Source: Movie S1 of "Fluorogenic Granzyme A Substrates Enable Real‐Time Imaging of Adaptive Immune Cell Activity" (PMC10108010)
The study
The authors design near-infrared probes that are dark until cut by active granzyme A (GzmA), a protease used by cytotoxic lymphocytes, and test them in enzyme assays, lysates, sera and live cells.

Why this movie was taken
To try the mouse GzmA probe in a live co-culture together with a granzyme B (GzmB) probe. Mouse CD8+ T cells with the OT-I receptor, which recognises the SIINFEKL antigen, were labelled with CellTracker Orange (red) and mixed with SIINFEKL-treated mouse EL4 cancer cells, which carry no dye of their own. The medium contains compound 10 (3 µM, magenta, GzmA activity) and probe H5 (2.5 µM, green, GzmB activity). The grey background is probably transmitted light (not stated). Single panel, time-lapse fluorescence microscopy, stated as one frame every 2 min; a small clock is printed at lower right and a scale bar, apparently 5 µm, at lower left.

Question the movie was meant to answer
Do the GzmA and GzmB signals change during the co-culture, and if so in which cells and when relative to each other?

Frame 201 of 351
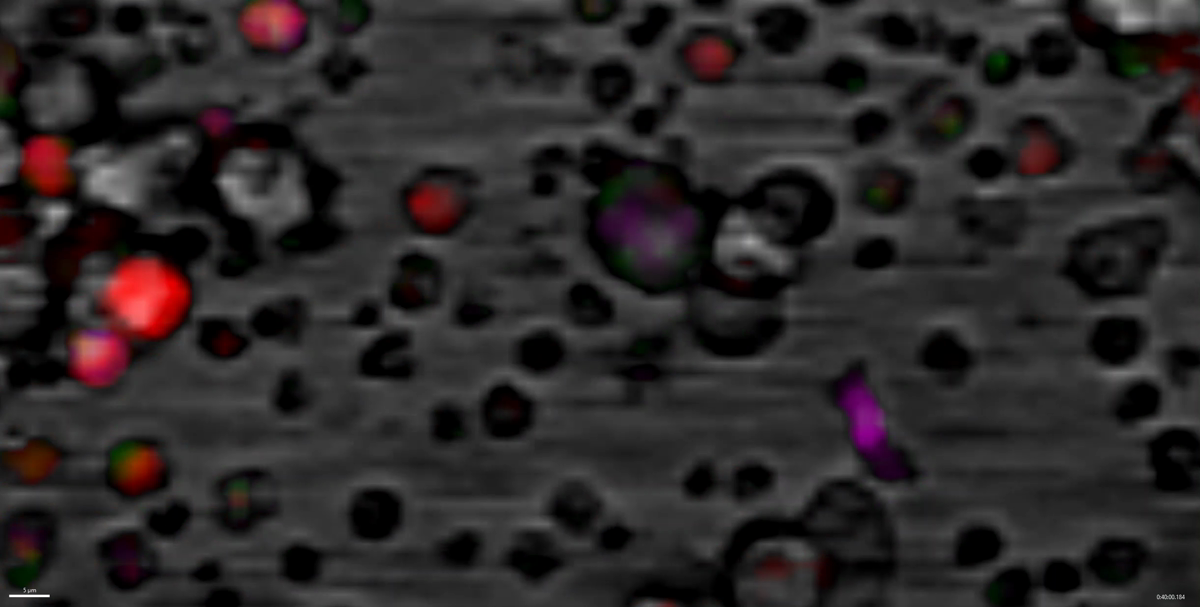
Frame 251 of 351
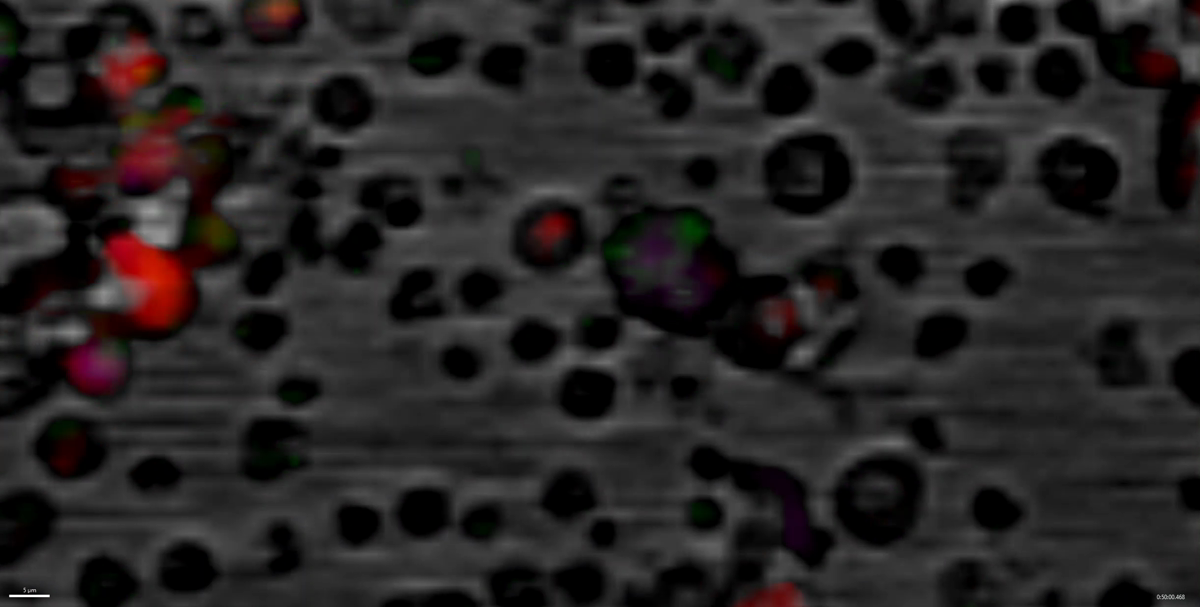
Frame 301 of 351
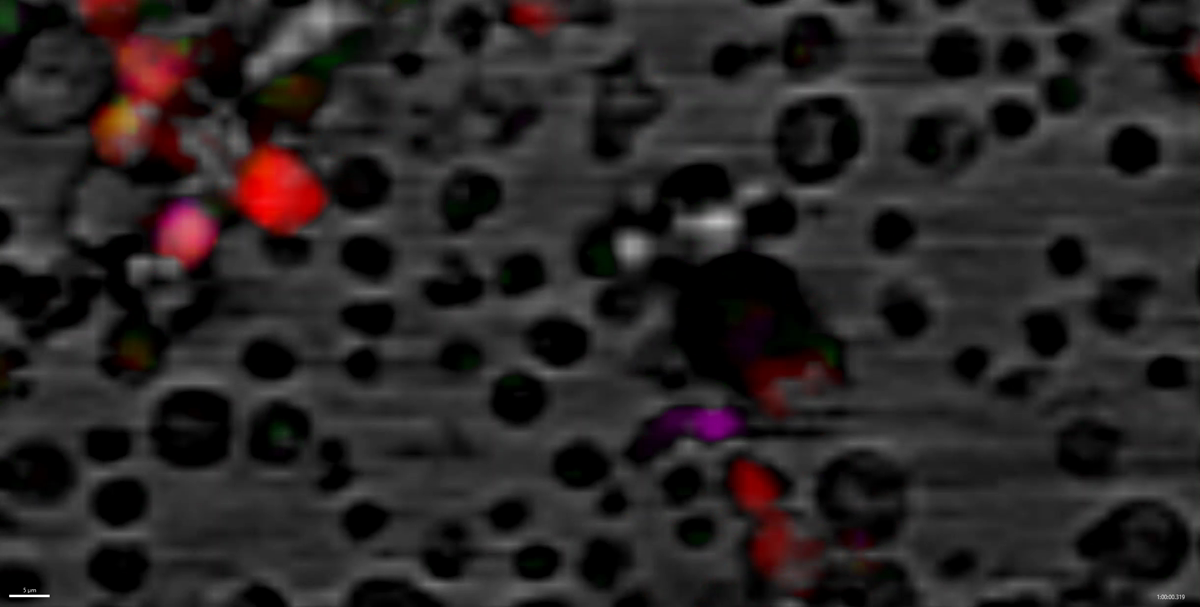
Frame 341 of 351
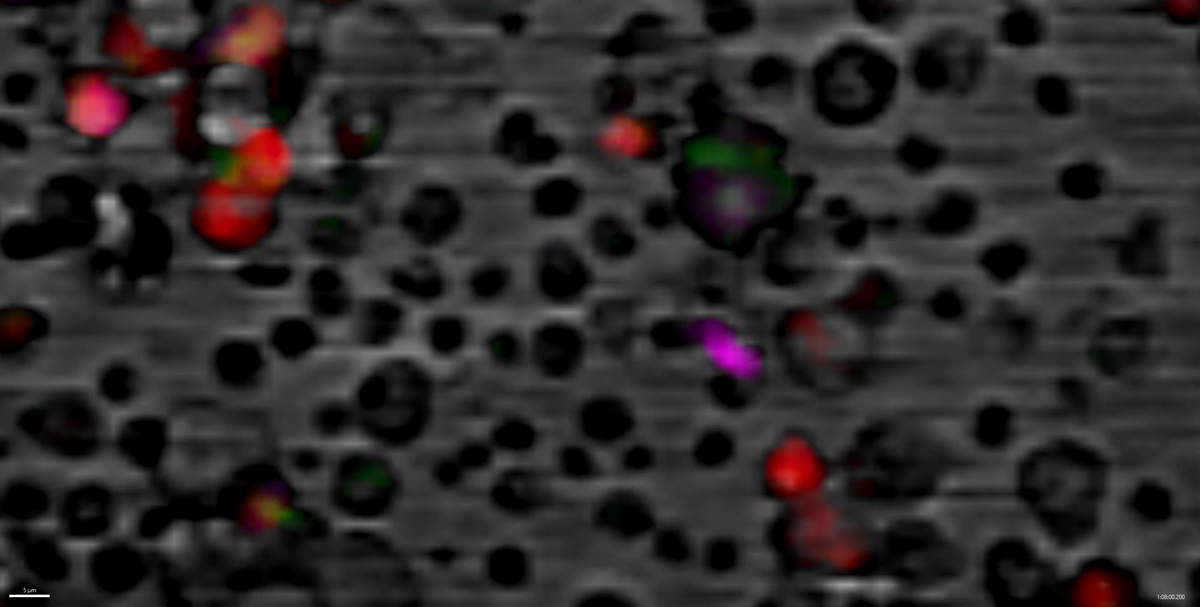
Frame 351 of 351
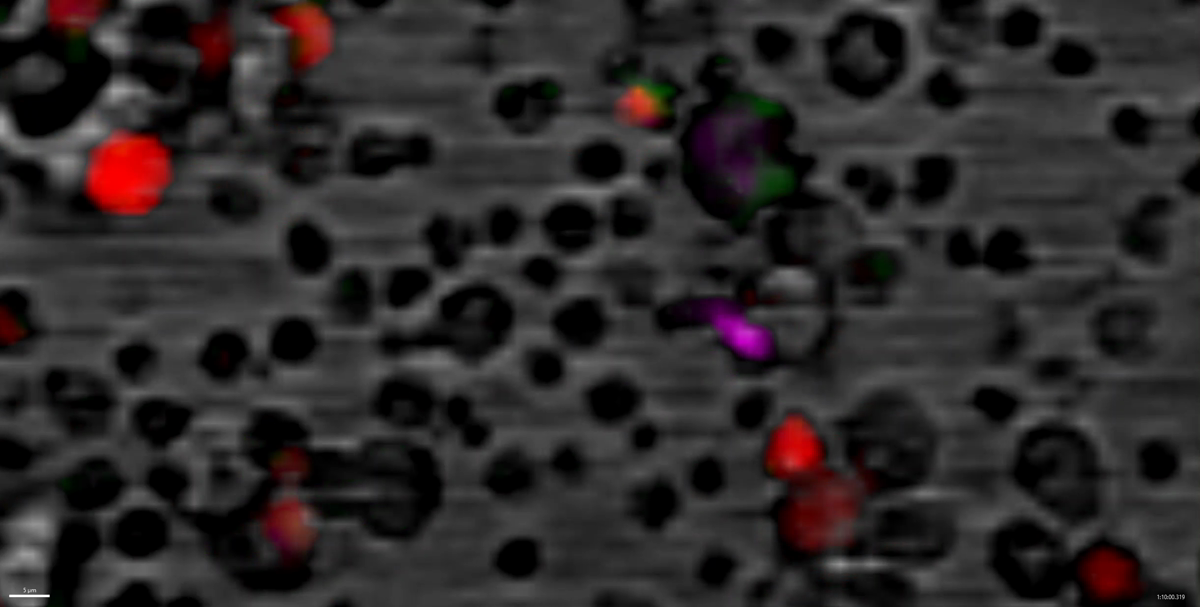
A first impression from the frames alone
An unlabelled cell under the GzmA-positive T cell seems to break into pieces and vanish, without lighting either probe. Frames: from 301 to 321 uneven pale and dark pieces lie directly beneath the GzmA-probe-positive T cell. At 331 that T cell has left this spot and a large unlabelled body with a broken pale interior and a thick dark rim lies there. At 341 it is a cluster of pale fragments and dark lobes, and at 351 the place is empty. My notes missed this. Knowledge: dying targets of cytotoxic T cells bleb and fragment. Inference: this is a candidate killing event ordered as contact, release, then collapse. The lack of probe signal would be informative if the cell was a target: enzyme too dilute, cleaved probe lost through a leaky membrane, or death by another route. Defocus or several overlapping cells drifting away could look similar.

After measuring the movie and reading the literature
Apparent cell break-up cannot be followed as one cell
One unlabelled cell seemed to break up beneath a killer T cell, but the event is only six snapshots two minutes apart that cannot be linked into one cell, so rearrangement of an overlapping, partly out-of-focus clump is the likelier explanation and cell death was never tested.

Missing tests come first. The movie has no death marker, no z-stack and no antigen-free control, and the one test that could be run, following the cell, came out against a single-cell reading.

The reader proposed that an unlabelled cell under a GzmA-probe-positive T cell breaks up and vanishes during frames 301-351 without lighting either probe. The pictures are as described: pieces under the T cell, then a broken pale patch in a dark rim, then a lobed cluster, then clear ground. They are six snapshots two minutes apart, each held for ten video frames.

In none of the five steps could the body be linked to its supposed next position, and in four of five its texture matched no better than random places. The test is weak, because a static neighbour passed it in only one of three steps, though with small consistent shifts. From 331 to 341 the body would have to move about 13 µm, well beyond the estimated drift. Dye-labelled objects in the clump are also hard to follow: 27 of 99 have no partner within 7 µm in the next snapshot. Within 12 µm only 6 of 99 lack one, so long jumps are not routine.

The appearance is not specific. One early cluster shows several pale lobes in a dark rim, with equal or higher local contrast in seven of seven snapshots, and does not vanish over them.

Some results favour a real event. Contrast in the body rises steadily from 301 to 341 and then drops, and its last form has bleb-like lobes. The magenta cell near it at 341 may have stayed and lost magenta, so it is not clean evidence that cells simply left.

Green signal in the body is at background. Magenta is about a hundredth of the T cell's, but slightly above background in some snapshots; other unlabelled bodies read alike. The absence of probe therefore marks nothing special.

The paper does not report this. Figure 6d follows the central EL4 cell in frames 81-171 and leaves out the left clump, and its flow data show compound 10 brightest in late apoptotic EL4 cells. The closest paper uses the same GzmB probe and cells with a death dye, and finds probe-positive deaths. Another found granzyme spots before target death in under 10% of conjugates, so a dark death would be no surprise.

Clump rearrangement under sparse sampling is the likeliest explanation, about 70%; a real killed target about 18%; drifting dead material about 11%. These are judgements. Defocus, cause and death itself are untested.

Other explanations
1) A real EL4 target blebs and detaches, about 18%. For: bleb-like lobes, steadily rising contrast, T cells touching the clump, antigen-loaded targets. Against: identity kept in 0 of 5 steps, similar texture in an early cluster, no death marker. Not excluded.
2) Pre-existing dead cell or debris carried past the clump, about 11%. For: uneven pieces are already there at 301. Against: no earlier track. Untested.
3) Dark death (leaky loss of cleaved probe, too little enzyme, or another route), about 1%, as a subset of rival 1 with a true probe negative. Against: channel floor clipped, magenta slightly above background in some snapshots, and other unlabelled bodies read the same. Mechanism wholly untested.

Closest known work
Nearest: PMC9061857 (opened at passages): same H5 probe, CellTracker Orange OT-I T cells and SIINFEKL-pulsed EL4, with Sytox Blue. H5 rises in targets and later colocalises with Sytox. Same system; differs in marking death and finding it probe-positive. What would be left as new is a death without either probe signal, which this movie does not establish.
PMC3695958 (opened at passages): OT-1 killing of OVA-peptide-loaded RMA-S targets with TO-PRO-3; granzyme spots in targets before death in under 10% of conjugates. So death without visible granzyme spots is known; it tracks granzyme protein, not probe activity.
PMC10265152 (opened at passages): OT-I killing of E.G7 imaged every 2 min with an apoptosis/necrosis reporter. Same interval and target lineage; death mode is readable there.
PMC10108010: source paper, opened.

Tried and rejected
Patch registration of the background gave scattered, low correlations; debris voting was used instead, with moderate peaks (z 4-7). An automatic scan for multi-lobed pale bodies missed the reader's own body at 301-341, so its counts are not used. Template tracking had low power on the static control. My earlier argument that labelled living cells vanish in the same way was too broad: viability was not tested and the 341 cell may have a red successor. My whole-field contrast comparison was replaced by matched discs. A field-wide focus change is not demonstrated by the bright-area measure.

